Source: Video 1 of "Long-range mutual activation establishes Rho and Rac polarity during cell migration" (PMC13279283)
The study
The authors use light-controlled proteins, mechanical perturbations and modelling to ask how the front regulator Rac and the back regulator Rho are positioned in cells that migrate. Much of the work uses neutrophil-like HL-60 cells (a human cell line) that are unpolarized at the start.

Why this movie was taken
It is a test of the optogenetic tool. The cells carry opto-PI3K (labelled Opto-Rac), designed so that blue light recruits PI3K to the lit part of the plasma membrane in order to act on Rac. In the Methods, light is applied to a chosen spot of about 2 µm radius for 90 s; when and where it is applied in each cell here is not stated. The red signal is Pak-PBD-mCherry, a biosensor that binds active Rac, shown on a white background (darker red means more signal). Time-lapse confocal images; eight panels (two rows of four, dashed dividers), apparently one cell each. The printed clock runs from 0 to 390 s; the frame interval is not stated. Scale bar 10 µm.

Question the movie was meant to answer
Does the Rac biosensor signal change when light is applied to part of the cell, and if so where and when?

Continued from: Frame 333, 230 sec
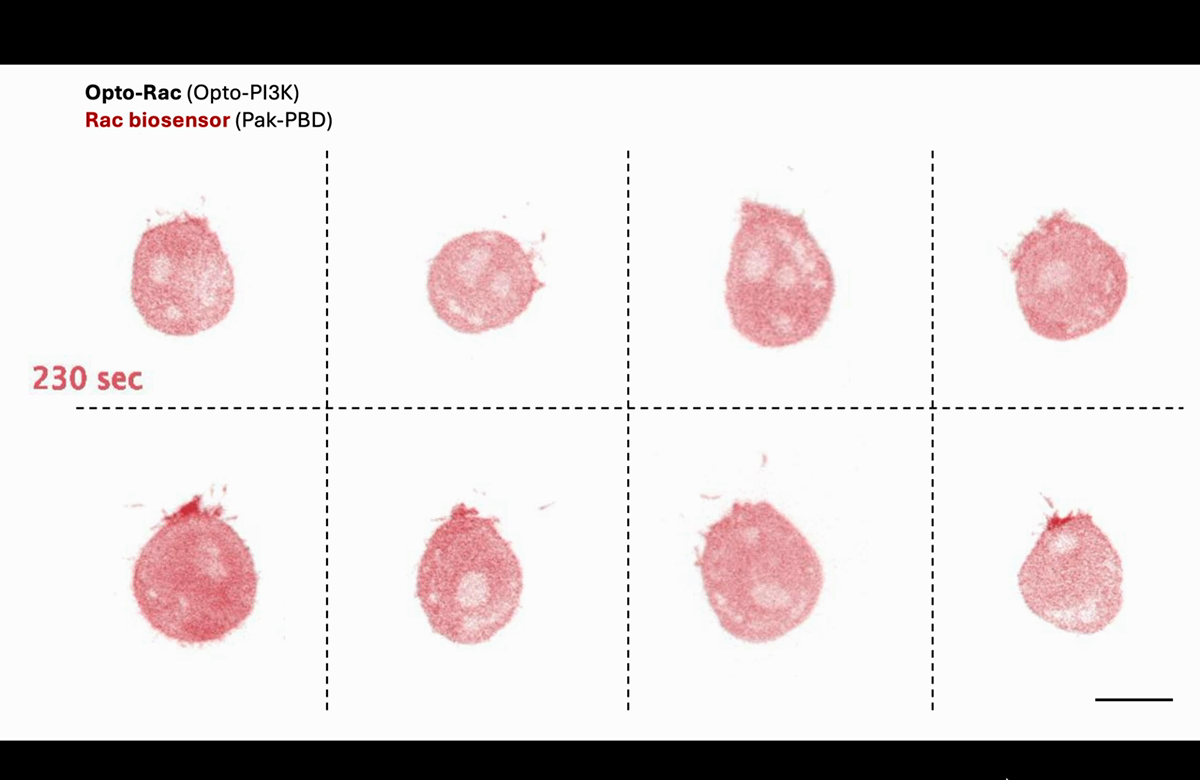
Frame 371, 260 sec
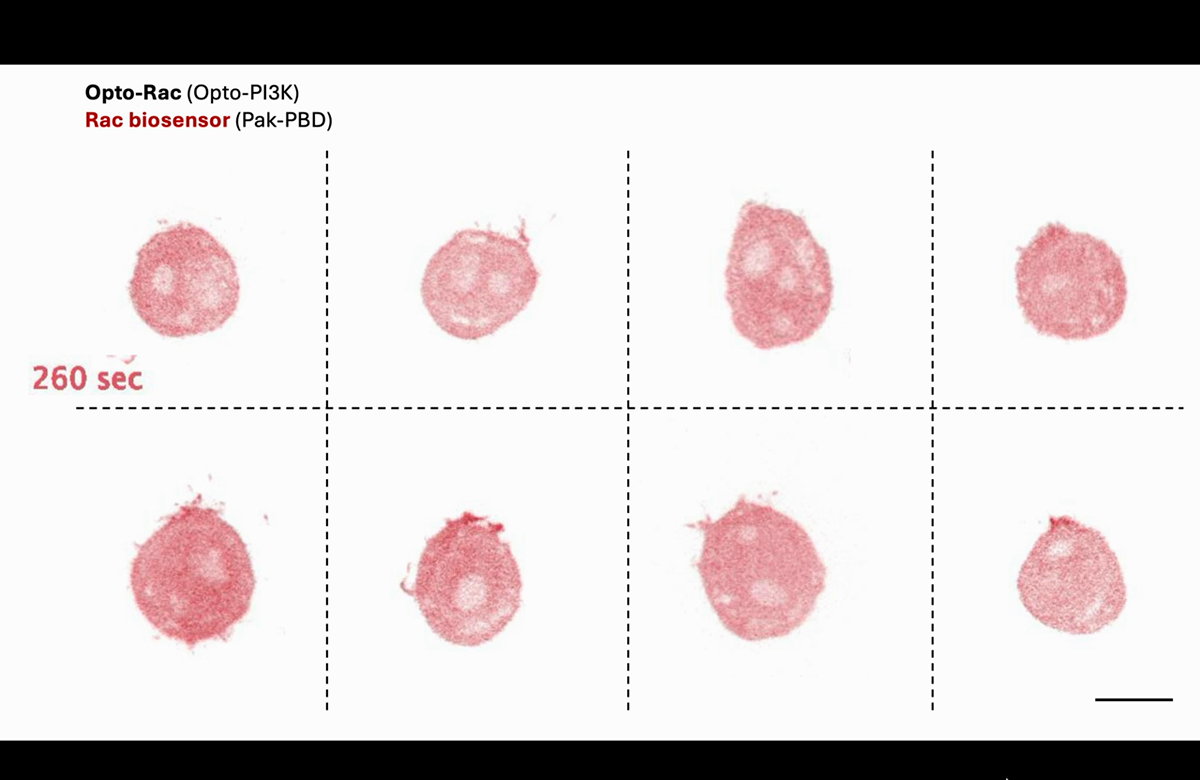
The revived Rac activity is brief and appears in different cells at different times, so by 130 s after light-off no cell has a stable front. The lower-left cell's dense Pak-PBD patch sprouts long spikes by 240 s, then breaks down to small tufts by 260 s, while short spikes reappear on its opposite side from about 250 s. The last lower cell's tuft shrinks to a small tip. Meanwhile the second lower cell rebuilds a dense, jagged band on its formerly lit side by 250 s and pushes out a hooked projection on its flank.

Such asynchronous bursts fit excitable Rac-actin feedback, in which local inhibition or actin turnover ends each episode. The flank and opposite-side activity suggests that the spatial bias left by PI3K is weakening, although folds moving through the plane may contribute.

Elsewhere, the first top-row cell loses its lobe and is nearly round. The third keeps its taper without clear sensor enrichment, so its shape still outlasts strong Rac activity.

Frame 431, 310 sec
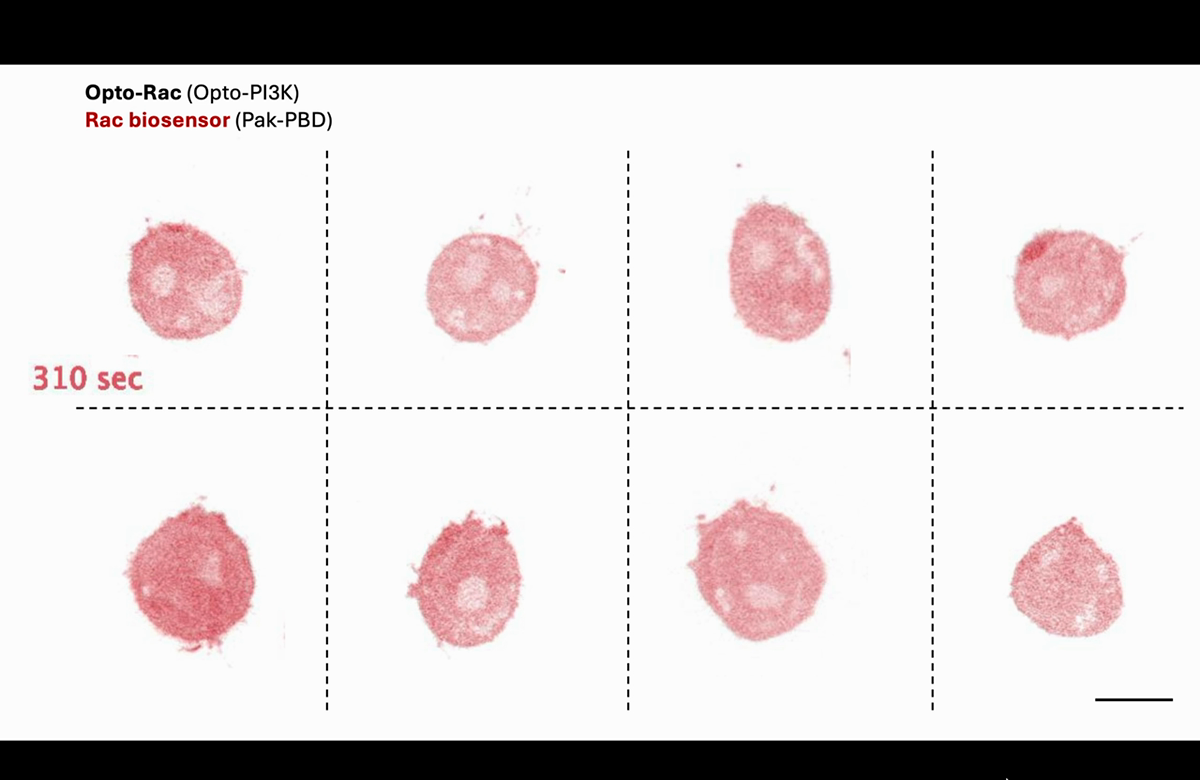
Three minutes after light-off, most cells are settling toward baseline, but small Rac-rich sites still form on formerly lit sides. In the fourth top-row cell, a Pak-PBD patch grows on one shoulder, next to the small tuft left by its collapsed folds, from about 2 µm² at 270 s to 6 µm² by 300 to 310 s, becoming dense and smooth-edged. It builds steadily, unlike the flickering spikes, yet the outline there barely advances. The first top-row cell forms a smaller cap that peaks at 280 s and is fading by 300 s. Endogenous feedback may be reactivating Rac in membrane held close to the body, but a ruffle folded flat, or a closing macropinocytic cup, could concentrate sensor in the same way.

Elsewhere, bursts fail. The second top-row cell raises spikes by 290 s and loses most of them by 300 s. The second lower cell's band first condenses into dense knots at 270 to 280 s, then pales into low folds. The last lower cell's tuft shrinks to a tip on a tapered body, and the third top-row cell's taper finally softens into an oval.

The lower-left cell's opposite-side spikes persist and become more prominent, further evidence that the imposed bias is fading there.

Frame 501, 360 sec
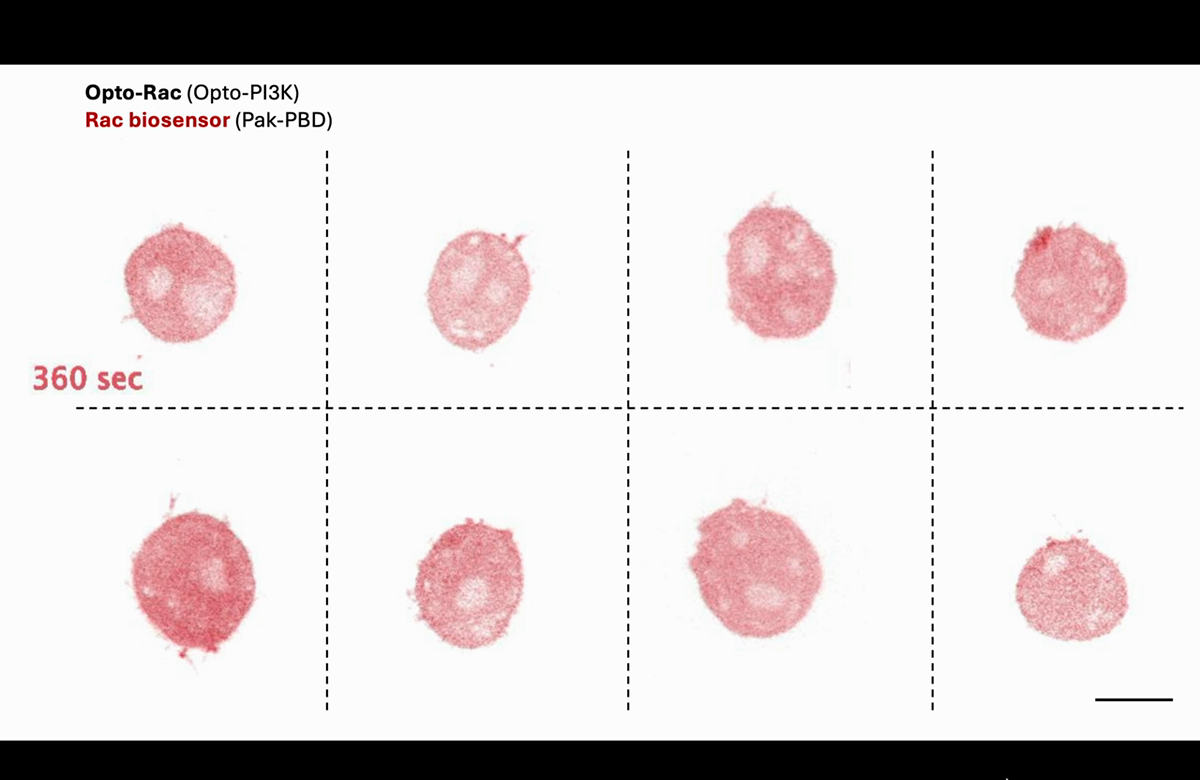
By 230 s after light-off, most cells have returned to a nearly round, low-Rac state close to their pre-light baseline. The last lower cell loses its taper and rounds up by about 340 s. In the lower-left cell, the formerly lit side smooths to a single thin spike, while its opposite side keeps a small cluster of spikes. The second lower cell extends flank spikes at 320 to 330 s, then withdraws them as its folds shrink to low bumps, and the first top-row cell's small cap fades out. With PIP3 probably near baseline, cortical tension can restore a round shape as protrusive actin disassembles.

The fourth top-row cell remains the exception. Its dense Pak-PBD patch shrinks slightly, to about 4.5 to 5 µm², but keeps its density and its place on the shoulder, and its outline looks knobbed by 360 s. It neither advances nor moves inward, so a compact ruffle and a cup lingering at the surface both remain possible. Feedback may sustain this small Rac site, but it has not become a broad front.

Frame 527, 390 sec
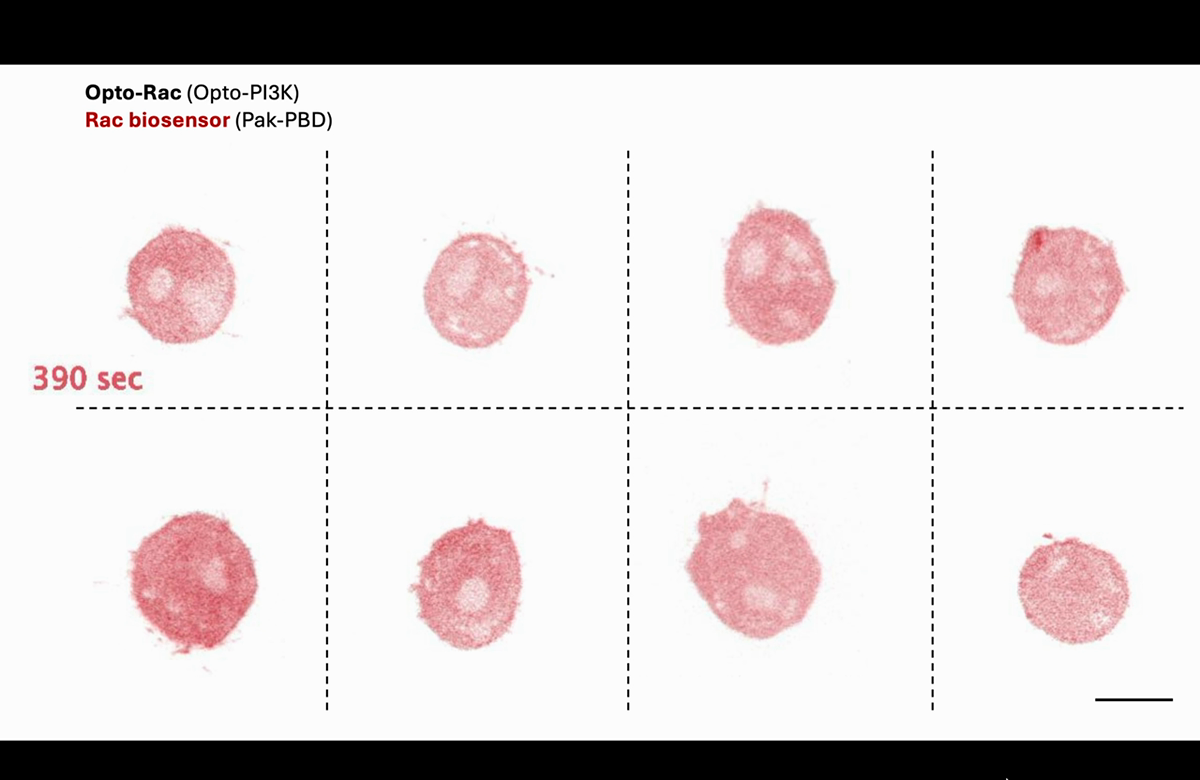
The cells have essentially completed their return to an unpolarized state: 260 s after light-off, none keeps a broad Rac-rich front. The lower-left cell loses the last spike on its formerly lit side by 380 s, and its opposite side keeps only small tufts. The second top-row cell's spike breaks into specks, while the third lower cell raises one thin spike at 390 s, much like the brief activity before light. That third lower cell still has a knobbly outline on its formerly lit side, so shape has not fully reset everywhere.

The fourth top-row cell still holds its Pak-PBD patch, compact, smooth-edged and nearly twice as dense as the cytosol. Whether it is a flattened ruffle or a cup cannot be told here.

Overall, local PI3K raised Rac activity within about 20 to 30 s in the fastest cells and by 90 s in all, mainly on the lit side. Protrusive signal stayed near its maximum for about 30 to 40 s after light-off, then fell to about an eighth by 200 s, which tool release, PIP3 loss and Rac inactivation could explain. The small later bursts hint at feedback that does not lock in polarity. Without a membrane marker or unlit control cells, folding and spontaneous activity cannot be fully separated from it.

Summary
These unpolarized HL-60 cells convert local PI3K input into transient, one-sided Rac activity. PI3K makes PIP3, which helps exchange factors load Rac with GTP; active Rac then drives branched actin. From 0 to 40 s the cells were round, with only brief spikes and ruffles. Circles marked one edge of each cell from 40 to 130 s, very probably the light period. Pak-PBD first gathered there at 60–70 s, and some thin arcs became ruffles by 90 s while others stayed smooth. Late responders joined by 130 s, and individual protrusions rebuilt within about 10 s. After light-off, protrusive signal summed over the cells stayed near its maximum until about 170 s, and several cells filled out into lobes or tapers. It then fell steeply, to about an eighth by 200 s. Small, local rebounds followed between about 220 and 310 s. By 390 s most cells were nearly round or oval, one was still knobbly, and one compact sensor-rich patch remained. Tool release, PIP3 loss and Rac inactivation probably explain the main decline; feedback may explain the late bursts.

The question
Yes: the biosensor changed, mainly on the lit side. The movie answers "where" and "when" well for the side of the cell and to about 10 s, but only partly overall. Cells with quiet edges at 0–40 s gained Pak-PBD at the circled membrane from 60–70 s. The 90 s frame shows strong and weak responders together, and by 130 s all eight had responded. At 140 s activity remained on that side; by 200 s most had declined, and by 390 s nearly all had returned toward baseline. Some activity arose outside the circles, and a flank patch in one cell preceded the others at 50 s. Folded membrane can exaggerate the signal, and there is no membrane marker or unlit control here. Two things favour real relocation of the sensor: smooth arcs came before folds, and in the first and fourth top-row and last lower cells the cytosol lost about 12–24% of its signal around the time of strong protrusion and regained much of it by 230 s, although other cells only paled, probably by bleaching. In one companion cell with light-controlled Rho activation, the same sensor did not build at the lit edge, so illumination alone is an unlikely cause. Rac activation is therefore likely but not fully isolated from ruffling.

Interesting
1. Shape outlasted strong Rac signal. The first and third top-row cells kept lobes at 200 s with little edge enrichment; the third tapered until about 310 s. Slow actin disassembly or cortical relaxation could explain this. In the companion Rho-sensor movie, several cells gain Rho signal on the formerly lit side after light-off, so contraction there may help end such lobes. I am moderately sure; image F-actin, myosin, Rho and a membrane marker in 3D.

2. Small bursts of Rac activity followed light-off. The last lower cell and the lower-left cell rebounded by 230 s, the second lower cell at 250–280 s, the first top-row cell near 280 s, and the fourth top-row cell built a lasting patch from 270 s. This could be excitable feedback on membrane biased by the input, or recovery from local Rac inhibition, whose half-time is near 90 s in latrunculin-treated HL-60 cells (PMC10553818); spontaneous bursts or optical slicing are possible. I am moderately sure of the bursts, less of the cause; image PIP3 and Rac volumetrically, with PI3K or Arp2/3 inhibited after light-off.

3. The lower-left cell lost opposite-flank spikes by 120 s and showed them again from about 250 s. A front might suppress distant protrusion through membrane tension, a known long-range inhibitor in neutrophils (PMC4900667), or through competition for shared components. This is tentative, from one cell; repeat in many cells with sham light and tension measurements.

